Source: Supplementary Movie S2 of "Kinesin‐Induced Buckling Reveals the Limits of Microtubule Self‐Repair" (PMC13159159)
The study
The authors use purified proteins, computer simulations and PtK2 cells to ask how bending and motor activity affect the microtubule lattice and its repair.

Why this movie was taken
It introduces the cell-free motor assay. Microtubules grown from calf brain tubulin are fixed to streptavidin-coated glass by a biotinylated seed, usually at the minus end; the rest is not anchored. Surface-bound human kinesin-1 (truncated KIF5B-GFP) is powered by ATP. Magenta is fluorescent tubulin; the stabilised seed and cap carry more label (40%) than the GDP lattice between them (12%), so the ends look brighter. No cells are present. Single-panel clips are shown one after another, each with a printed label and clock; the clock appears to restart between clips, so times are not continuous. Confocal, 37 °C; Methods give 0.6 s between frames in general, not confirmed for every clip. Playback 20 fps. Scale bar 2 µm in the frames seen. Whether free tubulin is present is not stated.

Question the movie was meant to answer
How do the shape and position of microtubules anchored at one end change over time on active kinesin, and does this differ between filaments?

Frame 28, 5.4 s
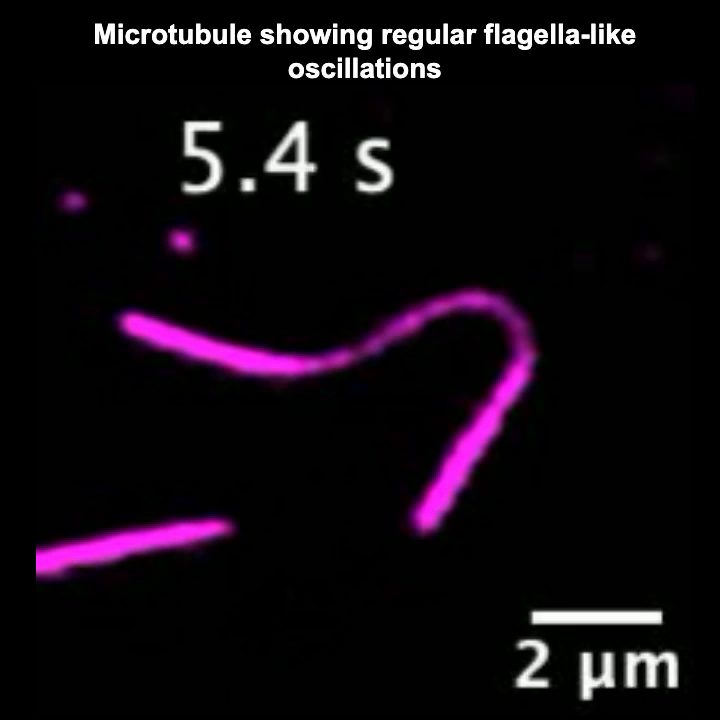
Each microtubule here is a stiff tube of tubulin, held to the glass by its biotinylated seed, usually at the minus end, while the rest lies over surface-bound kinesin-1. Using ATP, each motor steps toward the plus end; because the motor is fixed, it drives the microtubule minus end first. A free filament would glide, but an anchored one is pushed against its own seed, so the GDP lattice is compressed and should buckle. The experiment asks how that load changes filament shape and position over time, and whether filaments differ.

This microtubule starts as a single arc and is already being reshaped. By 5.4 s a bend of opposite sign has appeared at one lattice border, turning the sparsely labelled GDP lattice, about 4 µm long, into an S between two heavily labelled, straighter stabilised ends. The tightest turn has a radius of roughly 1 µm. Microtubules have persistence lengths of millimetres in other work, so thermal motion alone could hardly bend one this tightly; motor force against the anchor is the likely cause. One end sweeps through about 45° at roughly 1 µm/s, so it is probably the cap, while the other hardly moves, as a seed should. The dim middle reflects its lower label fraction and is not evidence of lattice damage. A neighbouring filament has come into view from 3 s, its visible part nearly straight. The clip's title promises regular beating, but no cycle has been seen yet.

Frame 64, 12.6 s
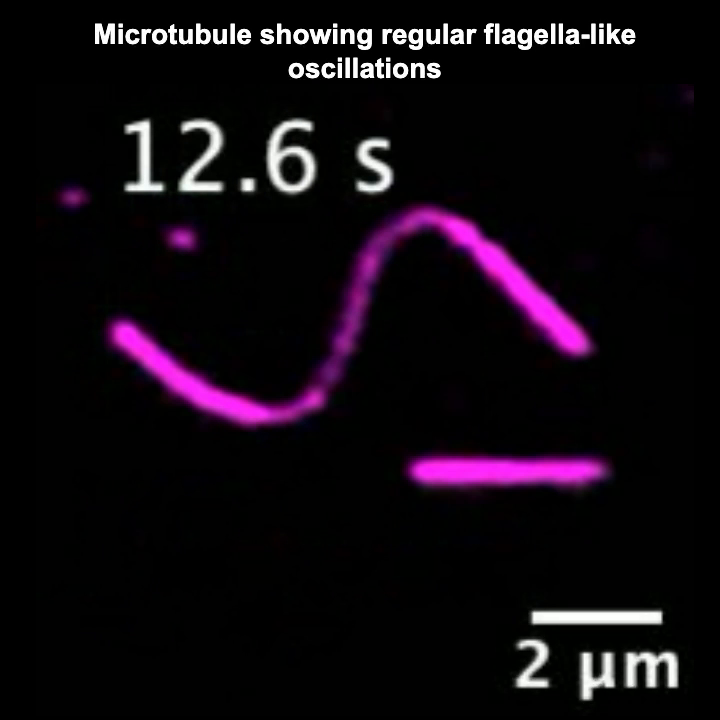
The anchored microtubule is being driven into its own seed, and its bend is travelling outward. The end opposite the swinging one stays put while its stabilised segment tilts, so this is the seed, held near its outer tip like a pivot, and the moving end is the cap. The cap slides along its own axis, lattice first, at roughly 0.5 µm/s at its steadiest, as expected for kinesins pushing toward an anchored minus end. That feeds the GDP lattice into a taller, steeper S. The outer bend shifts along the filament to the lattice–cap border, and the cap swings outward through about 75°, fastest at the start and after 10 s. Such base-to-tip travel resembles a flagellum, but no cycle has completed.

The neighbour is now seen to be a free filament about 3 µm long. It glides at 0.5–1 µm/s and stays nearly straight, an internal control showing that motors are active and that anchorage, rather than motor activity alone, probably causes the buckling.

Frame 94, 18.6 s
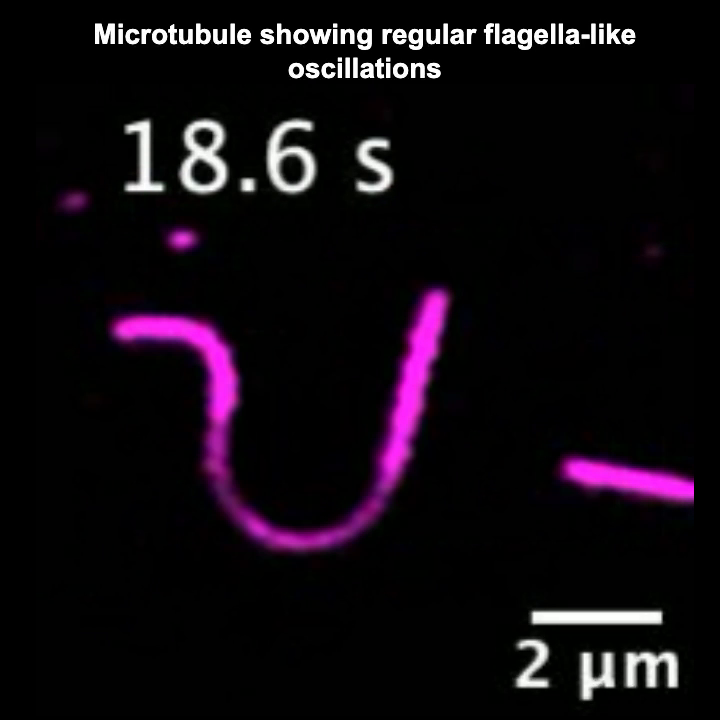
The anchored microtubule has passed through about half a beat: its curvature wave has moved outward and a bend of opposite sign has formed near the anchor. The bend at the seed–lattice border deepens into a hairpin centred in the GDP lattice, while the old outer bend fades at the lattice–cap border. From about 16 s the seed bows the other way, ending in a hook about 0.7 µm in radius. Its tip stays put but changes angle, so the anchor probably works as a pivot.

The cap swings about 120°, slowly at first and fastest after 17.4 s. Then the hairpin opens into a broad U and the cap sweeps sideways; kinesin pushes along the filament, so stored elastic energy probably overcame some motor attachments. The lattice remains continuous.

The free filament slows from about 1 to 0.2 µm/s with its leading end out of view, making it a weaker speed control, though its visible part stays nearly straight.

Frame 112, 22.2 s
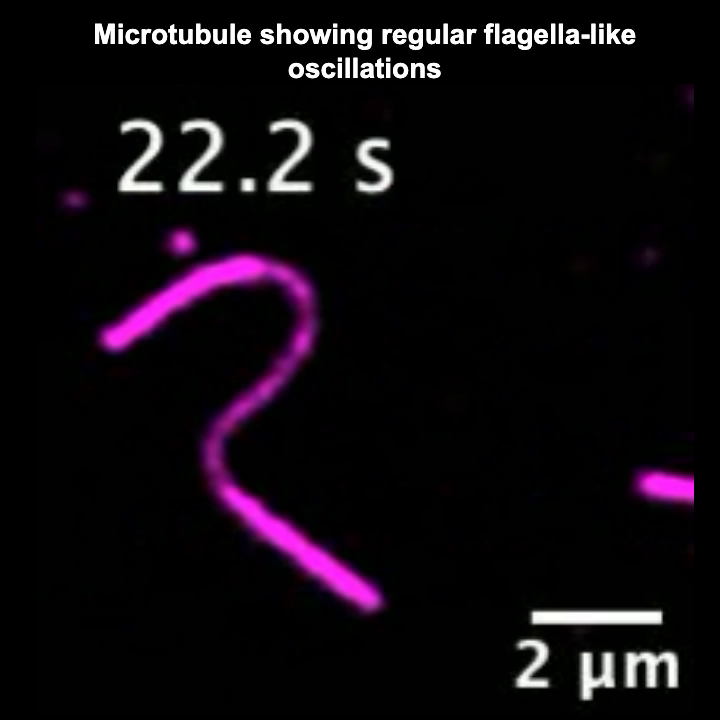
The anchored microtubule is passing its curvature outward again, now with the opposite bend leading from the base. The hook in the seed opens as its curvature moves onto the seed–lattice border and proximal GDP lattice, leaving the seed straighter and tilted about its nearly fixed tip. Meanwhile the U moves to the lattice–cap border and narrows. A border bend of opposite sign was building about 10 s ago, suggesting a period near 20 s, though no full cycle has been seen.

Kinesin still drives the cap lattice-first at roughly 0.5–1 µm/s. The cap also rotates about 110°, fastest after 21 s, when its outer end sweeps sideways at about 2 µm/s. That exceeds typical kinesin-1 stepping (about 0.8 µm/s), so this end is probably loosely held and whipped round by bending upstream. The lattice stays continuous.

The free filament almost stalls until 20.4 s, then advances about 1 µm, its visible part still straight, so local motor engagement probably varies.

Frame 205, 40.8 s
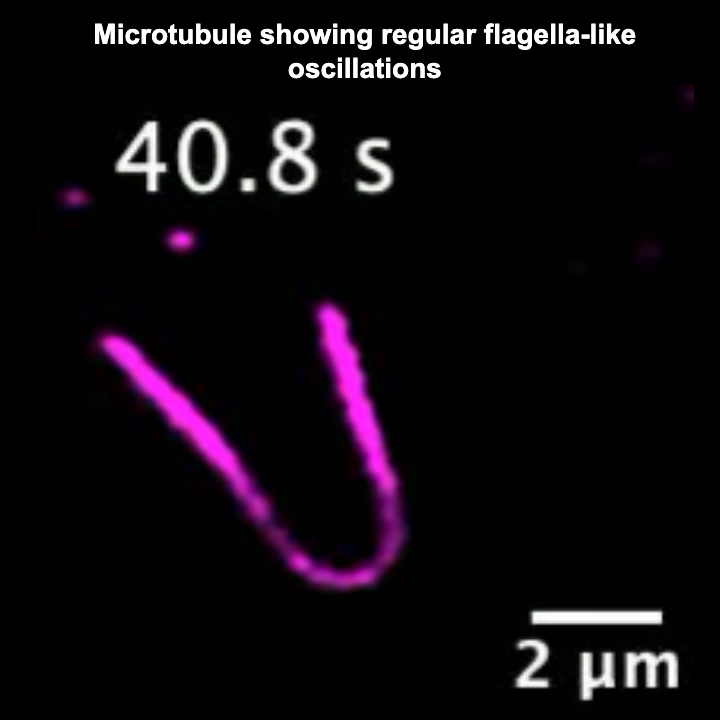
The anchored microtubule has reversed its beat and nearly completed a cycle. The leading bend passes from the seed border through the GDP lattice, while the older bend disappears through the cap. The seed then bows the other way about its fixed tip, slightly at 28.2 s and as a clear hook at 31.8 s. That hook becomes an S at 34.8 s, almost the mirror image of 22.2 s, then a U that shifts toward the cap. The cap turns about 200° from 31.8 to 37.8 s, then slides lattice-first at roughly 0.9 µm/s. The border bend of this sense was strongest at about 16 s and is again at about 36 s, which fits a period near 20 s. The opposite bend came between them at about 23 s, so the two half-beats are unequal, roughly 7 and 13 s.

The kinesins need not reverse. Their push follows the filament's axis, so each bend redirects the load, and elasticity plus the pivoting anchor can probably sustain alternation, as in follower-force models. The lattice remains continuous through these reversals.

The free filament barely moves until 28.2 s and is out of view by 31.8 s.

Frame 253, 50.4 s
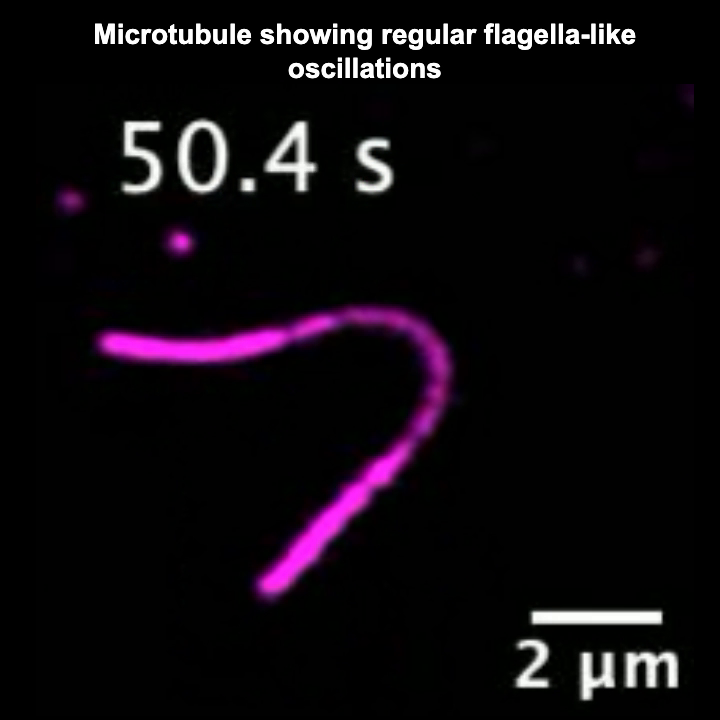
The anchored microtubule has now completed a full beat and is starting another. At 43.8 s the seed bows into a hook of the same sense as at 18.6 s, with the opposite hook between them at 31.8 s, and the border bend that follows returns after about 23 s. This sense therefore repeats in 23–25 s, slightly slower than the 20 s of the opposite bend. The new hook is only about half as sharp as the earlier one, so amplitude varies more than order.

The hook's curvature moves onto the seed–lattice border by 45.6 s and into the GDP lattice by 47.4 s, while the older bend moves into the lattice–cap border and fades. The cap turns about 225° after 43.8 s. It enters the bend lattice-first, roughly following the filament's path, and its tip averages about 1.6 µm/s until 46.8 s, above the roughly 1 µm/s at which free filaments glided, so elastic recoil probably adds to motor thrust. By 50.4 s the hairpin has opened and the seed bows slightly the other way about its fixed tip, presumably reloaded by kinesins pushing toward the anchor.

The lattice shows no visible break after repeated tight bending, although molecular-scale damage would not be resolved.

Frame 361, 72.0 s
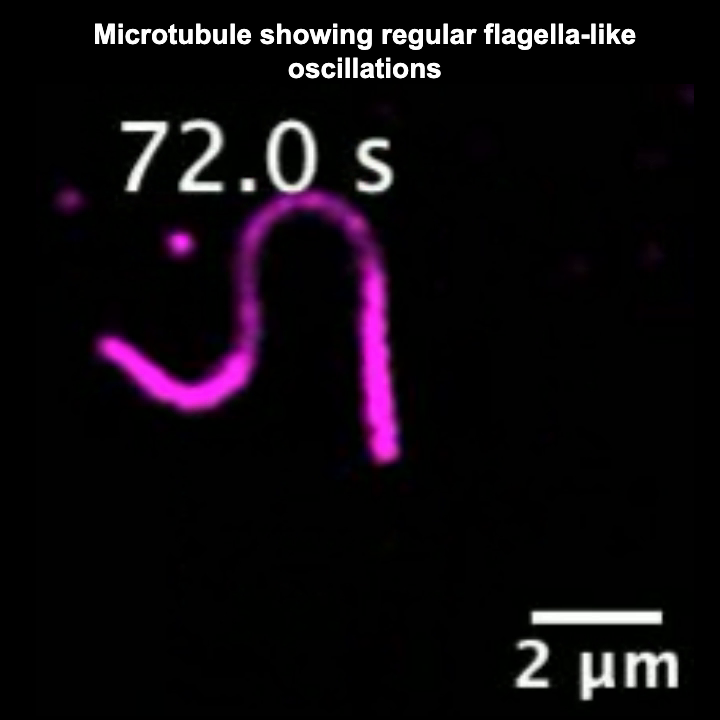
The anchored microtubule has kept beating for another cycle, with bends still passing from the seed toward the cap. The seed's weak bow at 50.4 s becomes a turn in the proximal GDP lattice by 57.6 s, then a deep U nearer the cap at 64.8 s. Meanwhile the older bend runs into the lattice–cap border and is gone. The opposite bend follows, and by 72.0 s the seed is hooked again about its fixed tip. Border bends of the same sense return after 21–22 s for both senses, between the earlier values. Timing is fairly regular but amplitude is not: the seed only bows by about 25° at 50–54 s and stays almost straight at 64–66 s, yet turns by about 100° in the hook at 70–72 s. A bend can therefore start at the seed–lattice border without the seed folding first.

The cap turns about 250° by 64.8 s, then reverses about 200°. Its tip moves at roughly 0.9 µm/s at first, as kinesin thrust could explain, but averages about 1.8 µm/s from 64.8 to 68.4 s, so released bending energy probably contributes. The lattice remains visibly continuous.

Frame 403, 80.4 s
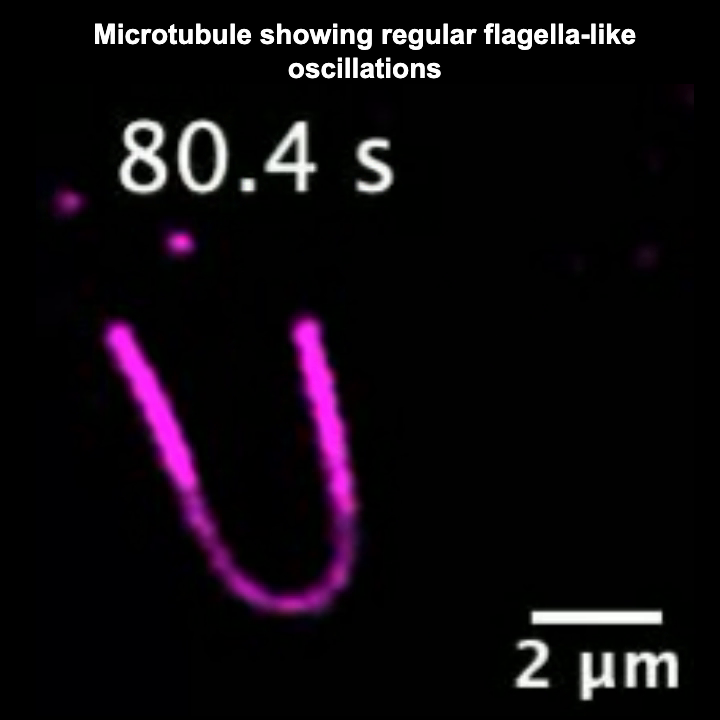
The anchored microtubule passes another bend from seed to cap, as the older bend unloads through the free end. The seed's hook at 72.0 s reaches the seed–lattice border by 75.0 s, the GDP lattice by 77.4 s, and is a deep U nearer the cap by 80.4 s. Behind it the seed straightens and tilts about its fixed tip.

Two regimes alternate. From 73.2 to 75.0 s the cap whips through about 110°, its tip averaging nearly 3 µm/s, about three times the speed at which free filaments glided. Stored bending energy therefore probably dominates, with local motors detached or yielding. The cap then slows, realigns and slides lattice-first at about 0.8 µm/s, suggesting kinesins again hold and drive it along its axis, feeding the U.

The border bend of this sense was last strongest at about 57.6 s and is again at about 76 s, a repeat of about 19 s. Repeats so far lie between about 19 and 24 s, so the rhythm is fairly steady even though the seed's hook is strong in one half-beat and weak in the next. The lattice remains visibly continuous.

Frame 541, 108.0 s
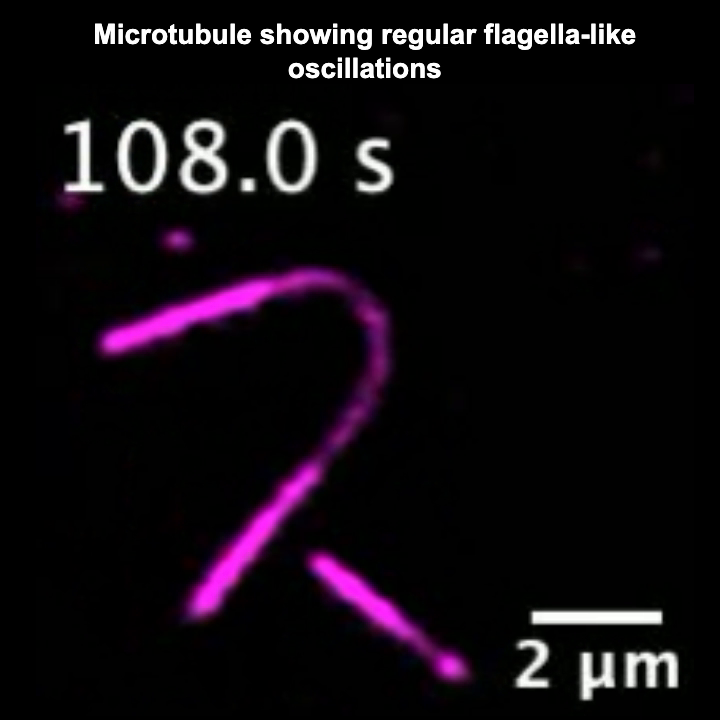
The anchored microtubule completes another beat, even while a free filament crosses it. The opposite bend at the seed–lattice border at 85.2 s enters the GDP lattice and becomes a U at the lattice–cap border by 94.2 s. A weak seed bow and border bend of the other sign follow; then the seed hooks strongly at about 101 s and the original border shape returns at 103.2 s, about 18 s later. Repeats now range from about 18 to 24 s, a reliable order with moderately variable timing, probably set by the number of engaged kinesins.

The cap turns about 290° one way, then about 210° back, and has begun another reversal by 108.0 s. Its tip averages at least 1.4 µm/s from 85.2 to 89.4 s, again suggesting elastic recoil.

A free filament of about 2.8 µm enters and glides nearly straight past the seed at about 1 µm/s, confirming active motors. It slows to about 0.3 µm/s as it meets the bent GDP lattice at 99–101 s. As it crosses, the lattice narrows into a loop about 0.7 µm in radius, and the anchored cap swings across. Between 101.4 and 103.2 s the free filament jumps forward at about 2 µm/s, faster than it had been gliding, then almost stops. Contact with the whipping filament probably pushed or dragged it, although steric contact cannot be told from a close crossing. The anchored lattice emerges visibly continuous.

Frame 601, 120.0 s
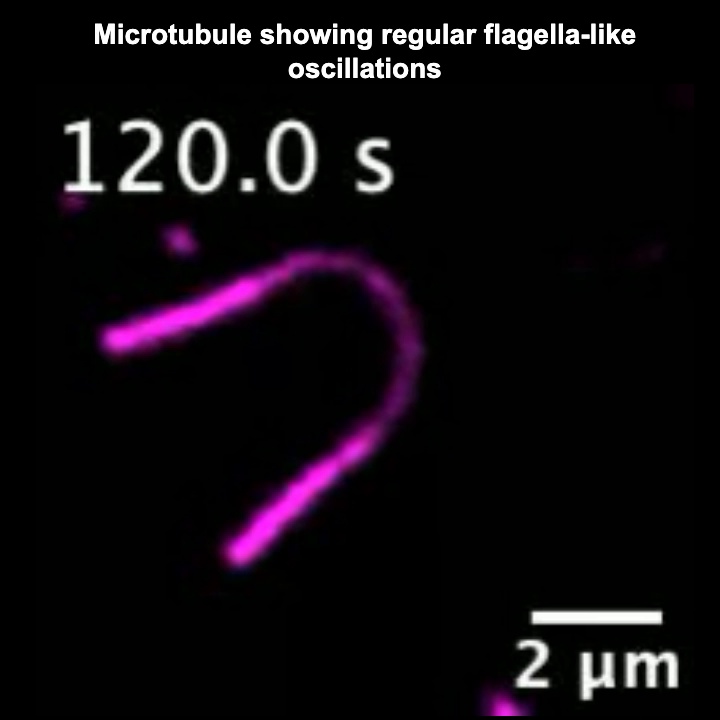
The anchored microtubule has almost stopped mid-beat, holding one bend in its GDP lattice. In the preceding beat of this sense, a bend went from the seed border at 85.2 s to a U at the lattice–cap border about 9 s later; this one left the border around 103 s and is still a broad arc at 120 s. The cap slides lattice-first by about 0.5 µm between 108 and 109 s, then creeps only about 0.3 µm in the next 10 s and perhaps a little more at 120 s. It barely turns, and the seed forms no hook.

The free filament resumes gliding at about 0.4 µm/s until about 116 s, so the stall is local rather than a general loss of ATP. It then almost stops too, mostly out of view. Bending a microtubule to a 1–1.5 µm radius takes on the order of 10 pN, the stall force of a few kinesins, so too few engaged motors could balance the elastic resistance; inactive kinesins gripping the cap are an alternative. This pause, after several beats of fairly steady period, is the clearest departure from "regular" beating. The brief dimming at 111 s is a loss of focus, and the lattice remains visibly continuous.

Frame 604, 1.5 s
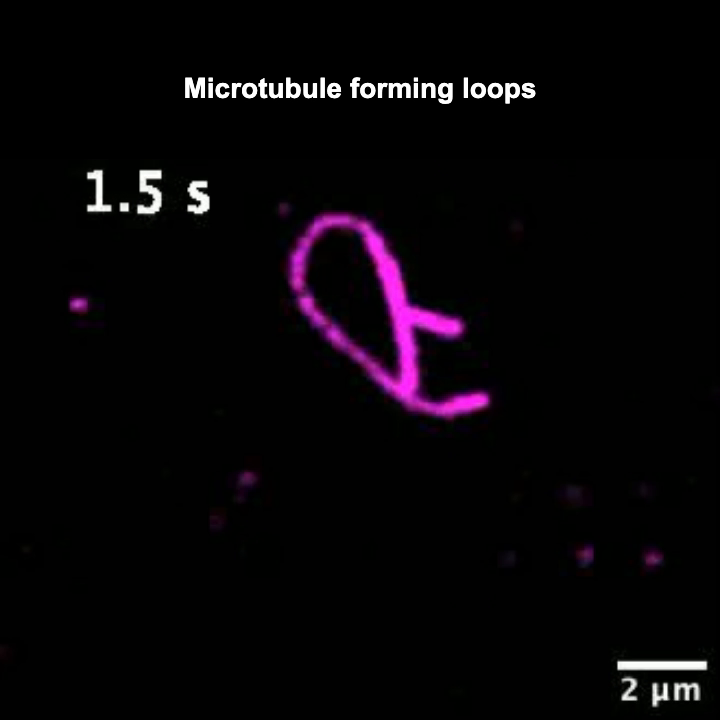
The movie now turns to a different anchored microtubule, whose GDP lattice has already curled back far enough to form a closed loop. The clock has restarted, so this is a comparison between filaments rather than the stalled beat resuming.

The loop is roughly 4 µm long, with its tightest turn about 1 µm in radius, similar to the bends in the beating filament. The less-labelled lattice links a short stabilised end outside the loop to a longer, heavily labelled stretch inside it. It appears to be about 6–7 µm long, against about 4 µm before, so the extra length probably lets kinesin thrust fold it back onto itself instead of releasing the bend through the tip.

Microtubules do not normally branch, so the side arm is probably a second filament overlapping the heavily labelled limb, or this filament's end emerging from beneath it. One frame cannot separate these, identify the anchored seed, or show whether the loop persists. The lattice's patchy labelling does not by itself indicate damage.

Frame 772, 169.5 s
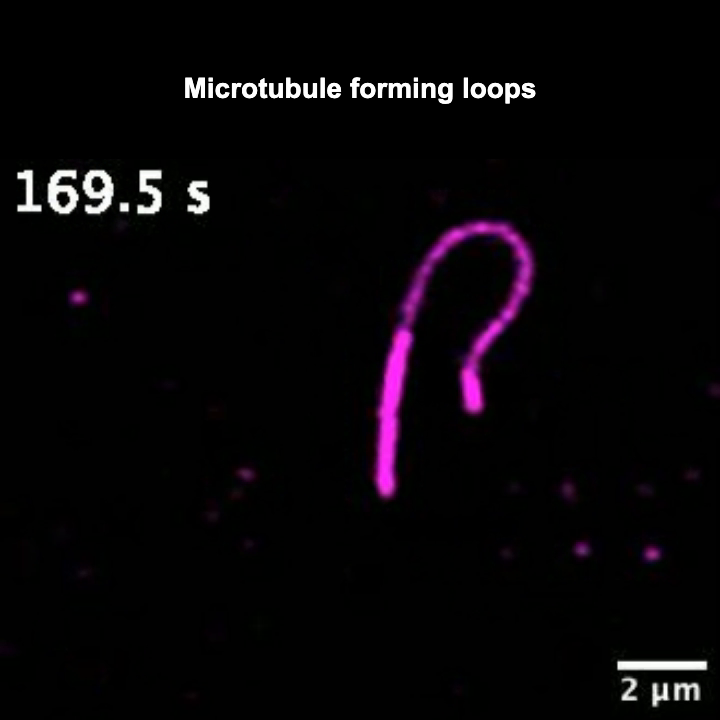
The anchored microtubule first reverses its bend like the beating filament, then stalls as an open hook. The short stabilised end keeps its outer tip fixed, so it is the seed. The long heavily labelled stretch, about 3.5 µm, is the cap. By 13.5 s the cap has pulled out of the first loop, so folding back did not trap it, contrary to my earlier guess. The seed swivels about its tip, roughly 200° one way by 37.5 s, and the filament passes through an S at 28.5 s into a nearly closed loop of the opposite sense at 34.5–37.5 s. The cap then swings back and leaves the hook at 43.5 s.

The hook adjusts slightly until about 65 s. From then to 169.5 s the cap's outer tip stays within about 0.2 µm while the seed rocks through some tens of degrees, most clearly at 112.5 s, so the U flattens and reopens. Motors near the seed evidently still bend the filament, but the cap does not give way. Engaged kinesins are probably stalled against lattice elasticity, or inactive motors grip the cap.

The side arm was a separate short filament: it parts from the cap by 10.5 s and glides away straight by 28.5 s. The lattice shows no visible break.

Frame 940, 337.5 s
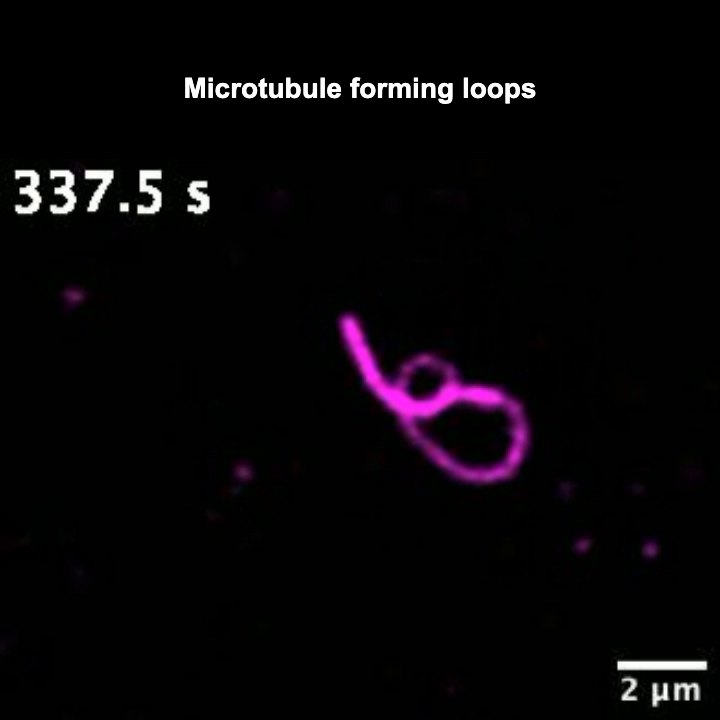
The anchored microtubule leaves its paused hook and winds into successive loops, so that hook was a temporary stall. From about 187 s the seed turns about its nearly fixed tip, and by 226.5 s the GDP lattice has folded into a small loop while the cap hardly moves. From about 230 s the cap gives way and curls into a figure with two loops. At 253.5–259.5 s that figure springs open: the seed hooks out, the older bend leaves through the free end, and the cap's tip moves at least 2.4 µm in 3 s, to rest pointing away from the seed. Stored bending energy probably drives this release.

The cap tip then stays put again, yet the lattice closes into one ring by 289.5 s and a second loop grows from 322.5 s, giving a two-loop coil by 337.5 s. The seed keeps turning one way throughout, about one and three-quarter turns since the hook. Probably kinesins near the seed keep driving bending while others hold or stall the cap, so curvature accumulates instead of escaping. The smallest loop, about 0.6 µm in radius, would need tens of piconewtons, the stall force of several kinesins. The lattice crosses itself without visible breakage.

